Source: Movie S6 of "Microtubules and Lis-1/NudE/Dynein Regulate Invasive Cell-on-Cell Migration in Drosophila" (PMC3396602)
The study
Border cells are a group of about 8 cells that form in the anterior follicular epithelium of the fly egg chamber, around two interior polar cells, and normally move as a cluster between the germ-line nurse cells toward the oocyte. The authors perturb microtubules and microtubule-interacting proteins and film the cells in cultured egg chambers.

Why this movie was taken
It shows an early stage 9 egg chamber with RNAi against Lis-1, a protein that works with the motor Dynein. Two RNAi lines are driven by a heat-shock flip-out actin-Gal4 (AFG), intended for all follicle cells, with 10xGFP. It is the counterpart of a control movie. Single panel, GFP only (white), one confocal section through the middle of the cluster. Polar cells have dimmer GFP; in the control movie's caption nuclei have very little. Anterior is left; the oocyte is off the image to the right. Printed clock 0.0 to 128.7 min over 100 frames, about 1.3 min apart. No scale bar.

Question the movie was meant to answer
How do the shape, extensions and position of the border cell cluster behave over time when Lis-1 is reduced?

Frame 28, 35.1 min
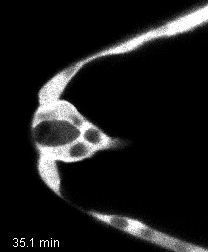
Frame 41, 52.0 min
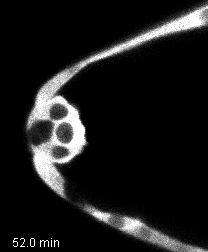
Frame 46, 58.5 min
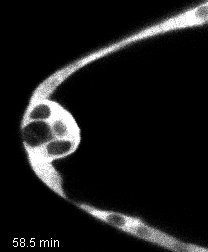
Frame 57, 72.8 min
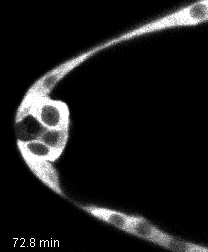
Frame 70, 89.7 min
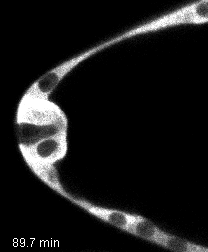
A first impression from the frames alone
Border cells circulate in one persistent sense for about 100 min while the cluster stays anchored. Seen: from about 25 min, nuclei on the upper side repeatedly slide anteriorly and flatten against the epithelium, while those on the lower side move germ-line-ward and then upward. The sense does not visibly reverse. The polar pair turns with them until about 51 min, then holds its orientation to about 69 min while border cells keep sliding past it. Known: migrating clusters can rotate and rearrange. Inference: an attached cluster may hold a persistent rotational polarity, so motility is spent on circulation rather than advance. The mid-movie decoupling argues against simple rolling of the whole chamber, but the section changes and cell identities are partly inferred.

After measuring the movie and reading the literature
A stuck cell cluster turns instead of advancing
In the single Lis-1-depleted fly egg chamber filmed here, the border cells stayed attached at the front and circulated in one sense in the plane of view for about 45 minutes, with mixed motion before and a stall after; whether Lis-1 loss has anything to do with it is untested.

Border cells round up at the front of the egg chamber, jostle, then leave. The first reader saw, in a Lis-1-depleted chamber, border cells circulating in one sense for about 100 minutes while anchored. I tracked the GFP-dark nuclei.

First, what failed. The sense reverses: B, D and E each run clockwise for several minutes before frame 39. After frame 75 the inner nucleus J goes clockwise while G goes counter-clockwise, and after a section jump at frames 86-87 nothing advances. The decoupling of the polar cells could not be verified; the gray body beside them may be a border nucleus.

What remains is a shorter episode. Five of 9 track segments turn counter-clockwise by more than 35 degrees, including D (+134, lower side round the front to the upper side) and G (+85); B, E, J and K do not. Windows starting at frames 39-75, about 47 min, contain no clockwise track, though only G is left from frame 69. Lines between nuclei, needing no centre, agree in sign. Waypoint-free tracking reproduces C, G and E, while D depends on where it is started. A synthetic rotation gave the right sign but poor size.

The speed is ordinary: on a common time grid, unsigned rates overlap with the attached control cluster in Movie S7. The direction is less so: net/path is 0.69-0.98 for the five segments against -0.49 to +0.30 for 8 S7 tracks. That is one chamber against one, in single sections with broken tracks.

The upper flank and tip move anteriorly relative to the lower flank, in the same sense. My rough estimate, about 0.3 deg/min, is well below D and G (about 2), but the flank was poorly tracked, so drag may set the direction.

The source paper already describes actin-dependent rotational or jostling movement in attached control clusters and plots its unsigned rate. Its Lis-1 figures cover migration, extensions, polar cell spacing and polarity, not rotation. Elsewhere, slbo clusters that fail to delaminate keep normal angular velocity, nonstop clusters tumble in place, and migrating clusters rotate with little advance.

I conclude that this is normal jostling in a cluster that has not left, coherent for about 45 min. What is new is only the Lis-1 background and the one-sense episode, in one cluster. That Lis-1 loss causes it, or that motility is diverted from advance, is untested. Signed 3D tracks in the authors' 21 Lis-1 movies and in controls, with flank nuclei as reference, would decide.

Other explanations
(a) Persistent rotational polarity tied to Lis-1 loss: about 10%. For: more persistent than S7 in 5 of 9 segments. Against: reversals before frame 39, J and K afterwards, 1 chamber. Test needed: signed tracks in many Lis-1 and control movies; cannot be run here.
(b) Drag by the moving chamber as main cause: about 9%. The tip and upper-flank features move anteriorly (tip about 30 px) while lower-flank nucleus L1 moves about 5 px, a shear of the same sense. My rough estimate is about 0.3 deg/min at the cluster edge versus 1.9-2.1 for D and G. Not measured well: automated tracking did not follow the upper dim cell, and it held the right-hand upper nucleus nearly still although the kymograph shows drift. It may set the sense.
(c) Section changes as the whole signal: about 3%. Smooth free tracks of C and G oppose it; identity joins (D at frame 47, E to H, H to J) and frame 86-87 remain exposed. Test needed: 3D stacks, not supplied.
(d) Chamber rolling about its long axis moves cells mainly out of the plane (geometry), so it would not make this loop.

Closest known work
Nearest: PMC9519887 (passages read). slbo-mutant clusters fail to delaminate but their cells keep wild-type angular velocity, actin-dependent; motility and invasiveness separate. Same: attached cluster with ongoing internal motion. Differs: slbo, described as back and forth.
PMC8129793 (passages read): nonstop clusters failing to delaminate tumble (index 100% in the example). Differs: index scores any position change, no sense; other gene.
PMC5382290 (passages read): rotating mode with little forward speed; polar cells rotate with the cluster, border cells can slide over them. Differs: migrating clusters.
PMC3396602 (source): jostling in attached controls. Differs: not Lis-1, unsigned.
Left as new: only the Lis-1 background and a roughly 45-min one-sense episode in 1 cluster. Seven searches showed no such report in titles or openings.

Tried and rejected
Automatic cluster masks failed, so the centre was set by eye and shifted +/-6 px. Free tracking from many seeds merged B, E, H, G when run backward; waypoints were added, then checked by forward free tracking (C, G, E agree; A stops early; D fails from frame 22). An alternative drifting centre kept the main signs, with smaller D backsliding. Continued circulation after frame 87 was rejected. The polar axis was judged by eye as unresolvable and not measured. Upper-flank blob tracking was rejected in favour of the kymograph. My earlier statement that all tracks were positive over frames 37-72 relied on bin means; the finer windows narrow it to starts at 39-75.

